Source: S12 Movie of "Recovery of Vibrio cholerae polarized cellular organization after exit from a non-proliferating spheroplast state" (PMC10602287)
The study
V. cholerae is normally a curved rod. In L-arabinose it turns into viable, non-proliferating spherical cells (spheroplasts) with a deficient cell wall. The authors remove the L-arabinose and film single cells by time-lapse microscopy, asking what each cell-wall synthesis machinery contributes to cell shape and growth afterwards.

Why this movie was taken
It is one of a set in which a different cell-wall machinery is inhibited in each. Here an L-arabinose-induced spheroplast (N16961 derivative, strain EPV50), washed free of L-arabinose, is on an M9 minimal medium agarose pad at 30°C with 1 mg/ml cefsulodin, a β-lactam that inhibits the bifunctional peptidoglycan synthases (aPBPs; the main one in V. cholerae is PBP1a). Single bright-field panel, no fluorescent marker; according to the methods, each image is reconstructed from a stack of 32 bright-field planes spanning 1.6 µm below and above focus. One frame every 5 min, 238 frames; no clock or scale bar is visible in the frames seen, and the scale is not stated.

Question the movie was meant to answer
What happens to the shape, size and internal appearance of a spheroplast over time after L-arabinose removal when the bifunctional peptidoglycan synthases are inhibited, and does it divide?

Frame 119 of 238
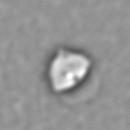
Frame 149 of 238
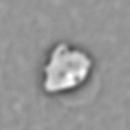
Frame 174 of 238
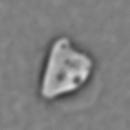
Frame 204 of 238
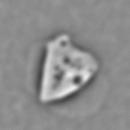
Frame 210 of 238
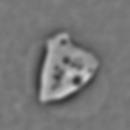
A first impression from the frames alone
A long-lived spike is lost at once, its two concavities fill, and a pale zone opens where it stood. Frames: at frame 163 a spike stands between two concave dents; by frame 170 a single straight edge runs from arm to lower corner (denser viewing put the loss at frames 166–167). The lower corner lies farther out after the event, and by frame 183 a faint border sits roughly where the spike tip had been. Inference: an inner-to-outer membrane attachment failed, tension redistributed to the remaining corners, and the freed gap filled with periplasm. The sequence of pinned point, snap, taut span and new compartment suggests that a few discrete links hold the two membranes together when the aPBPs are inhibited. Alternatively the attachment slid along the outer membrane and merged with the corner.

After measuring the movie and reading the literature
A spike on a swollen cholera spheroplast snaps
In one swollen, wall-weakened cholera bacterium, a thin spike on the cell body lengthened for about two hours, vanished within one five-minute interval, and left an edge that straightened within 15 minutes and in front of which a pale space slowly became visible.

One spike was lost, once, in the only cefsulodin-treated spheroplast filmed; no membrane or periplasm label exists for this cell, so the cause is untested.

The cell is an arabinose-induced V. cholerae spheroplast followed for about 20 h with its bifunctional wall synthases inhibited. Its bright body becomes angular while a pale compartment grows at lower right. On the opposite side a point lengthens: 2.2 px beyond its neighbours at frame 140, 5 px at 154, 7 px (about 0.5 µm) at 166. One frame later it is 1.4 px, and by 169 the edge is straight. The background is stable and no frame is duplicated. Body area does not fall, and the lower corner moves outward about five times faster for the next five frames.

A pale border then appears where none was. Kymographs show it leaving the edge halo from about frame 170-175, and its gap from the body grows from 12 to 19 px, which a fixed diffraction fringe would not do. Three measurements go against a neat story: the border is not above noise until about frame 192, it lies 6-10 px outside the old tip, and the tip was itself moving outward before the loss. The first reader's placing of the border at the old tip is not upheld.

In the paper's labelled cells, mCherry in the periplasm fills the space beside a flattened or dented body edge. So the best reading, about 55%, is that a point of the body was held near the outer membrane, the hold failed, the edge relaxed, and periplasm filled the gap. A fast slide into the corner, or withdrawal of a plain protrusion, remains possible. That a few load-bearing links shape the cell, or that aPBP inhibition reveals them, goes beyond one event.

Repeats: 0 of 5 other movies. Cefsulodin on rods (S11) shows an abrupt edge jump at 149-150 that makes a point. A22 and mecillinam were viewed only about every 20 frames, so they do not prove absence.

The source says these spheroplasts 'only increased in diameter'; Fig 2A jumps from 700 to 1175 min, over the event. The nearest paper opened, on Lelliottia spheroplasts, already has outer membrane outgrowing plasma membrane. What is left as new is one filmed, abrupt spike loss followed by a second pale zone.

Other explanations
1. Attachment slid along the outer membrane and merged with the lower corner (about 15-20%). For: corner speeds up at 166-171; tip row drifts down, 69 to 71, in 164-166. Against: no intermediate position in consecutive frames. Five-minute sampling cannot exclude a fast slide.

2. The spike was a plain protrusion (bud, whole-envelope point or residual-wall corner) that retracted or pinched off without being a tether (about 15-20%). For: branches and vesicles form in other cells of the paper; brightness cannot separate body from bleb; the rim lies outside the tip. Against: no vesicle is seen at 167-170; a compartment opens on that side afterwards.

3. Adhesion to the agarose held the spike (about 5-10%). Against: the tip moved outward, x 47 to 41. Not excluded.

4. Focus, reconstruction or drift artefact (under 3%). Against: checks.

5. The rim is a fringe of the new straight edge. Late frames: under 5%, as the gap widens. Before about frame 185 it cannot be ruled out (gap steady at 12-13 px).

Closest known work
Nearest opened: PMC7264237 (Lelliottia amnigena spheroplasts, passages opened). Same: outer membrane expands faster than the plasma membrane, leaving a large periplasmic space, with many vacuoles. Differs: species and medium; no pinned spike or sudden release in the passages read. Left as new: one filmed abrupt spike loss followed by a second pale zone in one V. cholerae cell.

PMC10602287 (source, opened): periplasmic crescent and engulfment, aPBPs needed; no spike or snap.

PMC6642908 (Deinococcus grandis spheroplasts, passages opened): large periplasmic space, dissociated outer membrane; no point attachment in the passages read.

PMC8820737 (V. cholerae lytic transglycosylase mutants, passages opened): wall material in spheroplast periplasm of mutants; no snap in the passages read.

PMC8386018 (E. coli plasmolysis at cell tips) and PMC5771553 (periplasm size set by lipoprotein anchors): abstracts only, not opened. Outer-membrane tethering is known in general.

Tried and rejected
Splice, duplicate frame, drift and focus jump: rejected.

A second spike loss in S12: not found. The notched left edge near the arm straightens at about 225-226, a milder change. Large outline scores at 222-234 are unstable segmentation and were discarded.

The automatic outline search in S5, S7, S16 and S17 was dominated by holes, branches and merging cells; its scores count neither as events nor as absence. So absence there rests on coarse viewing.

S11, frames 149-150: upper lobe edge jumps outward (5 px gain) beside a notch, making a point; not a repeat.

'Border where the spike tip had been': not upheld.

Literature searches on adhesion sites, tethers, Lol inhibition and spheroplast periplasm found no match; coverage is open titles and abstracts only.

